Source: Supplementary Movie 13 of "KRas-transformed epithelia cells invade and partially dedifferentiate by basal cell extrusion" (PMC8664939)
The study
The authors express oncogenic KRasV12 with EGFP, mosaically, from the krt4 promoter in the outer epidermal layer of transparent zebrafish embryos, and follow the cells live. EGFP-CAAX, a membrane-targeted EGFP, is the control. Some experiments also reduce p53, by morpholino or mutation.

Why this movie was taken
It is one of three movies (12-14) cited where the authors examine labelled cells in relation to the blood circulation. Its own caption gives no details. Green is most likely EGFP in cells carrying the injected construct, probably KRasV12; the p53 status is not stated. Magenta is a second marker whose identity is not given; a related movie uses gata1:mCherry for blood cells, but this cannot be assumed here. The injected constructs can also carry a green heart marker (cmlc2:GFP), unrelated to KRasV12. Single panel, 180 frames. Microscope, embryo age, frame interval and scale are not stated for this movie.

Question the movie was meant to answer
Where are the green cells relative to the magenta signal, and what, if anything, changes over time?

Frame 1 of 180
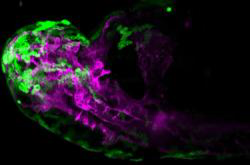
The skin of a young zebrafish is a thin sheet: a flat outer layer, where krt4 is active, over basal cells and a basement membrane, with vessels and other tissues beneath. The sheet normally acts as a sealed barrier, and in other epithelia a cell carrying active Ras can be pushed out of the surface or leave basally into the body. KRasV12 stays GTP-bound and keeps growth signalling on, so the experiment asks whether cells born in this layer stay there or come to lie near the circulation.

At the start, EGFP-positive cells, probably KRasV12-expressing, are concentrated over the head, where they form bright, irregular clumps, while thinner labelled patches follow the body outline, as expected for mosaic surface skin. A separate group lies by the probable yolk; the heart reporter could contribute there. The second marker fills a branching, partly tubular network through the head and toward the trunk. That shape suggests vessels, though blood cells or other tissue remain possible.

EGFP and the second marker overlap deep within the head outline, and some EGFP-positive bodies there look rounded. If this is a projection, skin lying above a vessel would look the same, so overlap alone does not show entry. Depth and movement must decide.

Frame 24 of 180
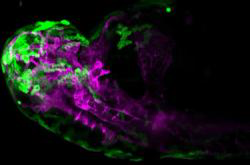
The EGFP-positive cells over the head hold their places: the clumps keep their outlines, the small ring-shaped body beside the lower clump stays put, and none is seen to migrate or divide.

Over the yolk the EGFP signal is not all static. A faint spot shows at frame 3 near the curved second-marker strand at the front of the yolk, another at frame 21 beside the irregular EGFP group, and an elongated streak there at frame 23; each is gone one frame later. Material that comes and goes this quickly beside fixed tissue is probably moving fast, as cells or fragments carried in blood would. Debris drifting outside the embryo could look the same.

The branching second-marker network keeps its pattern, which fits vessel walls or another fixed tissue better than moving blood cells.

The main gradual change is a curved band carrying both signals, which becomes clearer around the upper EGFP clump. It probably follows the rim of the eye, where zebrafish have a ring of superficial vessels. A vessel is unlikely to form there so smoothly while everything around it stays fixed, so a slight change in tissue position or depth is likelier. Mixed signal along the band could still be skin lying over a vessel.

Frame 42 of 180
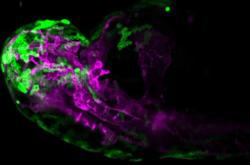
The EGFP-positive cells over the head still show no trackable entry into the second-marker network, and the change there is better explained by tissues sliding slightly past one another or by focus. The upper clump moves slightly toward the front of the head relative to the strands behind it, an upright second-marker strand becomes distinct beside the mixed band, and an arc below sharpens and loses some of its EGFP overlap. The ring-shaped body and trunk network keep their forms.

Small differences in shift like these suggest tissues at different depths, as if bright skin cells lie over separate, probably vascular, strands. Some earlier overlap was therefore probably superposition.

Between head and yolk, a compact EGFP-positive body appears at frame 36 and is gone at frame 37; a fainter one shows near the same place at frame 42. Two one-frame appearances in still anatomy mean that real time is passing and that something moves faster than the frames sample. This is roughly where the heart lies in young zebrafish, so circulating cells or fragments are plausible, but no vessel is resolved around either body.

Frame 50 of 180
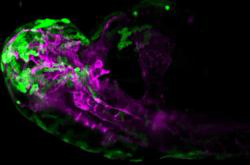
EGFP-positive material now crosses the yolk, and one body stays. At frame 43, signal shows at once in three places along the outer yolk: a faint spot at the trunk end of the fan-shaped second-marker field, a blurred streak near its outer end, and a bright spot on the yolk edge beside the long-lasting one. All are gone at frame 44. A faint spot comes up farther toward the head at frame 45, sharpens by frame 46 and then barely moves. This order fits headward transport followed by arrest, though separate bodies could give the same picture.

In young zebrafish, blood crosses the yolk surface toward the heart in the common cardinal vein; parasites injected into this vein in other work travelled on to the heart (PMC11769151). A circulating cell or fragment catching on a wall is therefore plausible, but nothing here places the body inside a vessel.

The head clumps stay fixed, and none visibly releases the body. The slender strand running into the trunk gains a little second-marker signal, as if a probable vessel were entering the plane or filling; the frames cannot separate these.

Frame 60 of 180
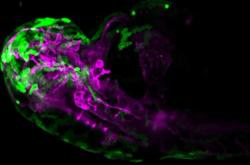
Another small EGFP-positive body appears, this time on the head side of the irregular EGFP group at the probable yolk. It is faint from about frame 52, clearer by frame 55 and still there at frame 60. A blood cell in free flow would not stay put that long unless the frame interval were very short, so this body is probably attached, lodged or slowly coming into focus. No cell is seen budding from the neighbouring group, so shedding is only a possibility, and no second-marker tube encloses the body.

The body that arrived earlier at the outer yolk edge persists, creeping slightly toward the head. Its long-lasting neighbour also shifts a little, so tissue drift may explain part of this.

The head clumps and ring-shaped body hold still. Second-marker loops and the evenly spaced row along the back sharpen, while the slender trunk strand loses some signal. These opposite changes favour a shifting plane or view over the strand filling, as I had allowed.

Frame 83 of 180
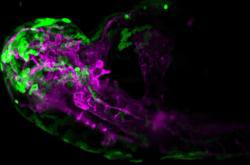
The EGFP-positive body on the outer yolk edge creeps toward the head while the labelled clumps over the head stay put. It covers about two of its own widths over the interval, fastest between about frames 73 and 76, and nears the end of the curved second-marker strand at the front of the yolk. Its long-lasting neighbour moves by less than a third of a width, so the tissue drift I suggested at frame 60 does not explain this.

The smaller body beside the irregular EGFP group edges headward to frame 71 and is then gone. At frames 72 and 73 a brighter body shows farther back, beside the curved strand, stretching as it moves, and at frames 74 and 75 spots appear between head and yolk. These cannot be joined into one track, so more than one body is probably passing. Faint spots in the same gap at frames 61, 64 and 81, and one behind the creeping body on the yolk edge at frame 83, repeat the pattern.

Slow creep and quick passage along a common route fit cells or fragments that roll or catch on a vessel wall while others are swept by. Macrophages carrying EGFP debris could also creep like this. Entry into a vessel is not shown.

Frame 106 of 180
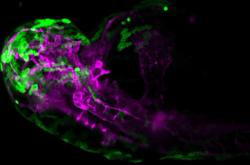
The EGFP-positive body at the front of the outer yolk edge stops advancing by about frame 87 and then separates into two. Just before this, a spot shows behind it on the yolk edge at frame 84, and at frame 86 a bright body flashes beside the curved second-marker strand while the creeping body becomes elongated. A second body may have caught on it then.

The elongated body holds nearly still, points a lobe into the yolk side by frame 98, and by frame 104 the smaller, fainter lobe lies clear on the head side. The joint EGFP signal changes little across the separation, so two stuck cells coming apart, or a cell shedding a fragment, fit better than a new body entering focus. Division is possible but unsupported, since no nucleus is marked. The brighter one slips slightly back toward the yolk, as does its long-lasting neighbour, so drift explains part of that.

The pause weakens steady transport but fits a body catching on a surface. The nearby second-marker strand still does not enclose either body.

Over the head, the EGFP clumps and the rounded body within the head outline stay fixed while second-marker strands gradually separate into distinct lines, again more like a changing plane than vessel growth.

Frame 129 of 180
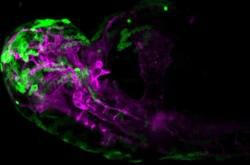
The EGFP-positive pair at the front of the yolk edge comes apart, and the smaller body can be followed as it leaves. It edges headward and into the yolk side, passes the tip of the irregular EGFP group at frames 114 and 115, jumps farther at frame 116 and is gone at 117. The brighter body keeps about three fifths of the joint signal and holds its place, which supports attachment to a surface.

A much faster passage follows. At frame 118 a line of seven EGFP dots spans about ten body widths across the fan-shaped second-marker field on the yolk; it is absent in the frames on either side. At frame 119 a streak lies on the yolk edge behind and beside the stuck body, and at frame 120 only a spot remains at its head end. That order runs toward the head. One body caught at successive instants during a frame would leave such a row, as would a short train of cells. The path fits the common cardinal vein, which carries blood over the yolk to the heart in young fish, although depth is not shown.

EGFP spots then appear between head and yolk at frames 123, 124 and 129, as passing material would. The head clumps stay fixed; changes in the fine second-marker line and the upright strand suggest shifting tissue or focus, not growth.

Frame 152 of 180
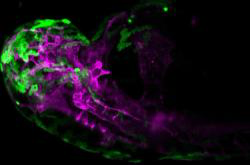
EGFP-positive material again crosses the yolk in a single frame while the labelled skin over the head stays in place. At frame 131 a line of eight dots runs over the fan-shaped second-marker field, almost on the path taken at frame 118, and it is absent at frames 130 and 132. Repeated use of one path favours a real channel, probably the common cardinal vein, over drifting debris, and one body caught at successive instants remains the simplest reading. A faint spot between head and yolk at frame 135 could be later material on the same route.

At frame 140 a second, fainter body appears beside the stuck one, on its outer side, and it is still there at frame 152. The stuck body does not dim, and the pair's total EGFP signal rises by about a third, so an arriving cell or fragment that lodged, or one coming into focus, fits better than shedding. No split is seen. The stuck body slips only slightly away from the head.

The second-marker strand there now shows farther along, ending close to the fainter body. That brings EGFP near a probable vessel, but not demonstrably inside it.

In the upper head, a diffuse second-marker patch resolves into an open loop by frame 141, then holds; a shift in focus explains this more simply than growth.

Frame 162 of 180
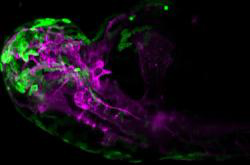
The two EGFP-positive bodies at the front of the yolk become one: by about frame 157 a bright core with a faint tail, pointing away from the head, lies where there were two. The joint signal does not fall through frame 161, so the fainter body has probably pressed against or slipped behind its neighbour and not let go. Fusion or engulfment cannot be told from overlap. The adjacent second-marker strand still does not enclose them.

A small EGFP-positive spot along the back of the head persists to frame 158 and is abruptly gone at 159. It lies at the body outline, so a skin cell or fragment lost from the surface is as likely as anything circulating.

From frame 160 to 162 the second-marker tissue of head and trunk slides slightly tailward, and the row along the back condenses into a line, while the EGFP clumps over the head do not move. The deeper tissue thus shifts beneath a skin layer that stays put, perhaps by a twitch or relaxation of the body. The rounded EGFP body within the head outline flattens gradually through the interval and barely moves, although the strands beside it do. That suggests it does not lie in those strands. Tissue movement, not vessel remodelling, explains these changes.

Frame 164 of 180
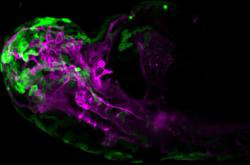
The deeper tissue keeps sliding tailward beneath labelled skin that holds still: the second-marker strands of head and trunk move again by a similar small step, while the EGFP clumps and the ring-shaped body stay where they were. The two EGFP-positive bodies on the outer yolk edge move together, a little outward and toward the head, so the yolk surface probably carries them. This differs from the earlier creep, when one advanced while its neighbour hardly moved. The one at the front also looks smaller and more compact, which could be slight defocus as easily as rounding up or losing a fragment; no piece is seen leaving.

Within the head, the second-marker branch point facing the yolk edges tailward and its strands look crisper, while the mixed band blurs. Opposite changes in sharpness over two frames fit tissue flexing or a tilting plane, not vessel remodelling.

The bright EGFP spot within the head outline still overlaps second-marker signal, yet it hardly moves while the neighbouring strands slide. A cell held in those strands should travel with them, so the spot more likely lies in another layer, perhaps skin.

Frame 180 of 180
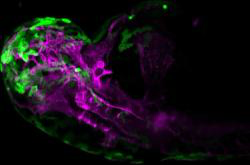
The EGFP-positive body at the front of the yolk holds its place and its form: a compact bright core with a faint tail along the yolk edge, pointing away from the head, from frame 164 to 180. The tail brightens a little, but no stretching or loss of a fragment is clear. If blood here runs headward, as the passages at frames 118 to 120 suggest, a cell tethered on its upstream side would look like this; the fainter body that joined it earlier would look the same. Its neighbour barely moves, and no new fast passage appears.

The head clumps, the ring-shaped body and the bright EGFP spot within the head outline stay fixed. That stillness argues against free flow. The fine line below the mixed band and the strand bordering the yolk fade while nearby strands persist, again more like changing focus than regression.

Overall, most labelled cells remained in place, while small EGFP-positive bodies crossed the yolk, some within a single frame, and others lodged, separated and left along the same route toward the heart region. Transport in blood is the best reading of the fast passages. What these bodies are, where they came from and how any of them entered a vessel were never seen.

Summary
Zebrafish surface skin normally seals the body from outside, while vessels run beneath it. KRasV12 keeps growth signalling active, and in other epithelia Ras-active cells can leave the sheet. Here, EGFP-positive cells, probably KRasV12-expressing, stay clumped over the head for all 180 frames. No cell in these clumps is seen to divide, detach or enter the second-marker network, which is probably vascular.

The movement is over the yolk. EGFP-positive material passes repeatedly, often for one frame only: a streak at frame 23, a body between head and yolk at 36, signal along the yolk at 43, and rows of dots across the fan-shaped second-marker field at 118 and 131. One body lodges at frame 46, creeps about two to three of its widths headward, fastest around frames 73-76, and stops by about 87. A smaller body separates from it at 104 and leaves along a continuous path by 117. Another joins it at 140, and the two merge by 157.

The network's own changes fit shifting tissue or focus better than vessel growth. With no frame interval stated, speeds are unknown.

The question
The movie answers more than the fixed cells suggest. Most EGFP-positive cells lie over the head and along the body outline, as skin should. From about frame 158 to 166 the second-marker network slides tailward beneath head clumps that do not move, so much of their overlap is superposition. Over the yolk, EGFP crosses about eight to ten body widths within single frames at 118 and 131, on nearly the same path. At 119 and 120 it shows on the yolk edge and then farther headward. This fits transport in the common cardinal vein, a route to the heart (PMC11769151). In companion Movie 12 a labelled body sits in a channel lined by a second marker and then shows farther along it; in Movie 14 a labelled cell moves among flowing cells. Those markers need not be the same as here.

The movie does not prove that KRasV12 cells circulate. The moving bodies could be cells, fragments or phagocytes carrying EGFP; leukocytes engulf Ras-transformed skin cells in other zebrafish work (PMC3001901). No release or entry is seen, and the marker's identity, depth and p53 status are unknown.

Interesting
1. Two rows of EGFP dots cross the yolk, at frames 118 and 131, each for one frame. They could be one body caught in successive optical slices, or a train of cells. I am confident that they are brief and share a path, not of which they are. Fast imaging of a single plane, with vessel, nuclear and macrophage markers, would separate these.

2. A compact EGFP-positive spot within the head outline is distinct by about frame 20 and remains through 180. It overlaps second-marker signal but hardly moves when the strands beside it slide around frames 160-166, so it more likely lies in another layer, perhaps skin, than inside those strands. Optical sections and a tracer injected into the blood would test this.

3. EGFP signal follows part of the second-marker strand entering the trunk, in frames 1 through 180. It could be an elongated cell beside a vessel, marker leakage between channels, or autofluorescence. When the strand slides late in the movie the EGFP appears to follow only partly, which weakens leakage. I am fairly sure of the alignment, but not of the cause. Single-marker and EGFP-CAAX control fish, with sectioning and a skin marker, would help.

